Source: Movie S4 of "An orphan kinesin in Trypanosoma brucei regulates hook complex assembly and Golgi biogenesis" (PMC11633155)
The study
The authors characterise KIN-G, an orphan kinesin of the insect (procyclic) form of the parasite T. brucei, using localisation, RNAi knockdown and in vitro tests of the purified protein.

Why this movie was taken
It is part of the in vitro motor tests. No cells are filmed. His-tagged KIN-G carrying the G266A mutation (a conserved glycine in the Switch II region of the motor domain's nucleotide-binding motif), made in bacteria, is attached to the cover glass of a flow chamber. Taxol-stabilised microtubules assembled from porcine brain tubulin, part of it rhodamine-labelled, are then added with 1 mM ATP. Companion movies show wild-type KIN-G with ATP or with the non-hydrolysable analogue AMP-PNP. Single panel, shown in grey: the signal is rhodamine-labelled tubulin, and the kinesin itself is not labelled. These microtubules have no polarity mark. Confocal microscope, one image every 5 s according to the methods; no clock or scale bar is visible in the frames supplied.

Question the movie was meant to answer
Do microtubules change position over time on a surface coated with the G266A mutant in the presence of ATP, and if so, how?

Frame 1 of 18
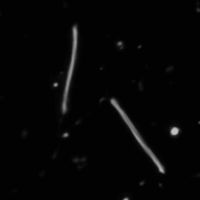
The system here is a gliding assay, a motor test turned upside down: KIN-G is fixed to the glass, so any stepping by its motor domains would push the microtubules along their own length. In kinesins generally, ATP binding, hydrolysis and phosphate release cycle the motor domain between strong and weak microtubule binding, and Switch II senses the γ-phosphate and passes that state on to the microtubule-binding face. G266A alters a conserved glycine in that element. In other kinesins, the equivalent change typically impairs hydrolysis and leaves motors that bind microtubules but cannot walk. The test is whether KIN-G G266A, given 1 mM ATP, can still translocate microtubules.

At the start, two long rhodamine-labelled microtubules, or possibly thin bundles, lie apart, one gently bowed and the other nearly straight. Both are in focus along most of their length, which fits filaments held close to the glass, probably by unseen KIN-G, although nonspecific sticking would look the same. The bowed one has slightly blurred ends, perhaps loosely tethered. The scattered spots are probably tubulin aggregates or short fragments, and any that are stuck down can serve as landmarks. One frame cannot show motion: gliding would carry a whole filament lengthwise, whereas thermal motion would only make loose segments waver.

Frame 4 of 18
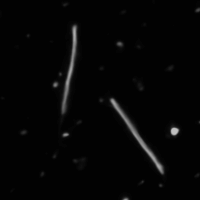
The two microtubules are not gliding: over about 15 s with 1 mM ATP, each keeps its place relative to the stuck bright aggregates, which also rules out stage drift hiding a movement. Their ends shift only slightly, with no shared lengthwise direction, as a motor pushing the filament would produce. The lower end of the bowed filament wavers a little sideways and blurs from one image to the next, which fits a short free segment jostled by thermal motion beyond its last attachment point.

Conventional kinesin typically glides microtubules at several hundred nanometres per second, so movement at that rate should have shown by now. Much slower gliding needs a longer watch. The filaments stay held near the glass, probably by mutant KIN-G that binds but cannot complete a productive ATPase cycle. Nonspecific sticking remains possible, and only the wild-type companion movie can show that this surface permits gliding.

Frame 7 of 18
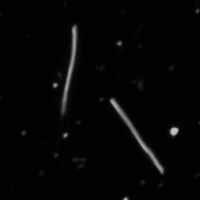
The microtubules still show no gliding, now about 30 s into the recording, so mutant KIN-G is producing no detectable net transport. Over this interval both filaments hold their place beside the stuck aggregates, and their ends shift by less than one blurred filament width. If that width is roughly 0.3 µm, set by optics because there is no scale bar, any steady gliding must be slower than about 10 nm/s. This makes the slow movement left open earlier less likely.

The bowed microtubule's lower end still varies in sharpness, and a very faint trace, forked in this frame, continues beyond it. The filament may extend as a loose, out-of-focus segment, so its apparent end may be the last part held near the glass rather than the true tip. The trace is close to the background level, however, so its shape in one image says little about how such a segment moves. Firm holding without transport fits G266A motors that bind but cannot step, though stillness cannot separate that from nonspecific sticking.

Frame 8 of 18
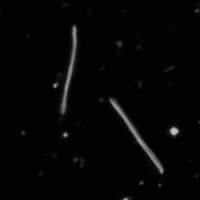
The microtubules are still held without transport: across this 5 s step both long filaments keep their places beside the bright, stuck aggregates, and neither advances along its own axis. The straighter filament now looks doubled near both ends, with a fainter strand alongside the main one, but its centre line has not moved aside. This could be two microtubules lying side by side, a little wavering while the image was collected, or noise in a weak signal, and one frame cannot tell these apart. The faint trace beyond the bowed filament's lower end is now a single short streak, still attached to the tip.

On the far side of the straighter filament, a blurred spot has sharpened into a short rod at nearly the same place and along nearly the same axis as its earlier, dimmer outline. Some faint spots I called aggregates are therefore probably short microtubules. The rod was elongated along this line from the start, so it seems held down along its length rather than swinging around one anchor. Such attachment fits mutant KIN-G that binds microtubules without driving them, but nonspecific attachment could do the same.

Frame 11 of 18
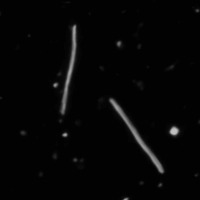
The mutant KIN-G surface still holds both long microtubules without moving them. About 50 s into the recording, their ends and the bow of the curved filament keep the same places beside the stuck aggregates, so even slow, steady gliding looks increasingly unlikely.

The doubling of the straighter filament was transient: it now reads as one band, with only a little flaring at an end along the way. A fixed, well-separated pair should have stayed double, so either a tight bundle or a noisy image of one filament is more likely. Its line on the glass stays constant to within a few hundredths of its width along the whole length, so its attachments persist and leave little slack between them.

The short rod nearby blurs and sharpens again without leaving its spot or turning, as a fragment held down on the glass would. The faint trace below the bowed filament has become a compact spot separated by a dark gap. It could be a separate attached fragment rather than the filament's free end, as I suggested earlier.

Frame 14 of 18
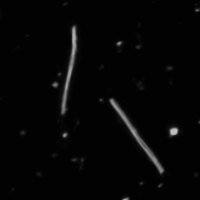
The mutant KIN-G surface still produces no transport. About 65 s into the recording, both long microtubules keep their places beside the stuck landmarks, and their ends shift no more than they fluctuate between successive images. With the same assumed 0.3 µm width, any steady gliding must now be below about 5 nm/s.

The small fragments also stay where they are. The short rod keeps its axis and then rounds up into a spot in this frame, while several dim spots change outline from image to image. Such changes are small enough to be noise in a weak signal, so they do not show that the fragments swing on tethers. The straighter filament was briefly notched near its upper end and now shows a shallow dark slit along its lower half. A tight pair of microtubules could give this, but the straighter filament carries only about 5% more tubulin signal along its length than the bowed one. If it is a pair, the bowed filament probably is too.

The bowed filament's lower end ran into a faint tapering tail, now almost gone, so a loose free end and a separate fragment both remain possible. Persistent attachment without stepping fits G266A, but nonspecific sticking remains possible.

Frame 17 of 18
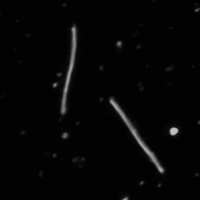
The mutant KIN-G surface still drives no microtubule transport. About 80 s into the recording, both long filaments keep their positions and lengths beside the stuck landmarks. With the same assumed 0.3 µm width, steady gliding would have to be below about 4 nm/s. The bow in the curved filament persists overall, without the progressive buckling that motors pushing against a fixed point could cause.

The slit in the straighter filament has closed, leaving a small side bump near its lower end. Taxol-stabilised microtubules are stiff over many micrometres, so one filament is unlikely to bend this sharply and recover within 5 s. The bump could be a strand of a loose bundle, but at this size noise along the filament's edge explains it as well. The bowed filament's faint tail reappeared, then shrank to a dim spot beyond its lower end, so whether it is a free end or a separate fragment is unresolved.

The short rod has regained its elongated outline along its original axis, so it too is attached without turning. Fragments and long filaments alike therefore appear fixed. G266A probably blocks productive ATP use while allowing binding, but the movie cannot identify the attachment as KIN-G.

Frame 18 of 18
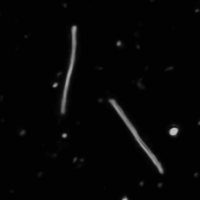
The mutant KIN-G surface ends the recording, at about 85 s, as it began: both long microtubules are held near the glass and neither has been carried along its axis. Over this last step their ends change shape but do not advance together relative to the stuck landmarks, so the limit of roughly 4 nm/s on steady gliding stands.

The slit along the straighter filament's lower half has reopened and its upper end is blunter and splayed. A split returning in the same stretch hints at a tight bundle, but it is too shallow to resolve two strands, and this filament is hardly brighter than the bowed one. The short rod still lies along its original axis, so the fragments, like the long filaments, look attached rather than mobile.

For these two filaments, then, 1 mM ATP produces no detectable transport. In the companion movie, wild-type KIN-G with ATP moves microtubules lengthwise by about a quarter of such a filament's length in every image, so this kind of assay does permit gliding. The simplest reading is that G266A uncouples microtubule binding from stepping. Misfolded mutant protein with nonspecific sticking would look the same here.

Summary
In this gliding assay, KIN-G on the glass should push microtubules lengthwise if its motor domains couple ATP hydrolysis to stepping. G266A alters a Switch II glycine; in other kinesins, the equivalent change usually impairs hydrolysis while sparing microtubule binding. A change at a different Switch II residue, KIF3B E250Q, likewise gives a rigor motor that decorates microtubules in cells (PMC11043552).

At 0 s, two long rhodamine-labelled microtubules, or thin bundles, lay near the glass. Neither had advanced at 30, 50, 65 or 85 s. Filaments and stuck aggregates share a sideways shift of about a fifth of a filament width, which is stage drift. With that removed, neither filament's midpoint moved by more than about 1% of its length. Assuming a 0.3 µm blurred width, steady gliding must be slower than about 4 nm/s, against several hundred nm/s typical of conventional kinesin.

Only small local changes occurred: filament ends varied in sharpness, the straighter filament appeared split at about 35, 65 and 85 s, and dim fragments varied in outline while staying in place. The filaments' sideways fluctuations are no larger than those of the immobile microtubules in the companion movie with wild-type KIN-G and AMP-PNP. Image noise could therefore account for most of them, and they are not good evidence of thermal movement on loose tethers.

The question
No: with G266A and 1 mM ATP, the microtubules do not measurably change position. Comparing frames 1, 7, 11, 14 and 18 shows both filaments keeping their places and lengths relative to the stuck aggregates, with no lengthwise advance, turning or release.

The companion movies give the contrast. On wild-type KIN-G with ATP, microtubules glide lengthwise by about a quarter of the length of filaments like these in each image, so in 17 intervals these two should have travelled about four lengths. This assumes the same magnification and image interval. With AMP-PNP, wild-type KIN-G leaves microtubules stuck in place, much as the mutant does here.

The movie answers the positional question clearly for these two filaments over 85 s, but the cause only partly. Retained binding without productive stepping is the simplest reading, and later work by the same approach calls G266A motility-dead (PMC13544905). Misfolded mutant protein with nonspecific sticking would look the same; that later study counts microtubules that do not glide as nonspecifically attached (PMC13544905). The movie has no mutant-free surface to separate these.

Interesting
1. The straighter filament shows a shallow slit along its lower half in frames 14 and 18, but not in frame 11. It may be two closely bundled microtubules, perhaps bridged by KIN-G. It is slightly wider than the bowed filament but only about 5% brighter, where a pair beside a single microtubule should be twice as bright. Confidence is low for a bundle and very low for KIN-G bridging. Compare intensity with known single microtubules, and mix mutant protein and microtubules in solution.

2. The bowed filament keeps its curve throughout. Taxol-stabilised microtubules are stiff, so several anchors probably hold the bend, unless the filament is intrinsically curved. Curved filaments are also held in the AMP-PNP companion movie. Confidence is moderate for multiple anchors, low that they are KIN-G. Dilute the mutant, label it, and use protein-free blocked glass; then wash in high salt or ADP to see whether the filament releases and straightens.

3. The short rod beyond the straighter filament sharpens and blurs (frames 7, 8, 11 and 18) but keeps nearly the same axis whenever it is elongated. It is probably a short microtubule held at more than one point or along its length, not pivoting on one tether. Confidence is moderate that it does not turn, low that KIN-G holds it. Faster TIRF imaging at higher signal would show whether any fragment pivots.

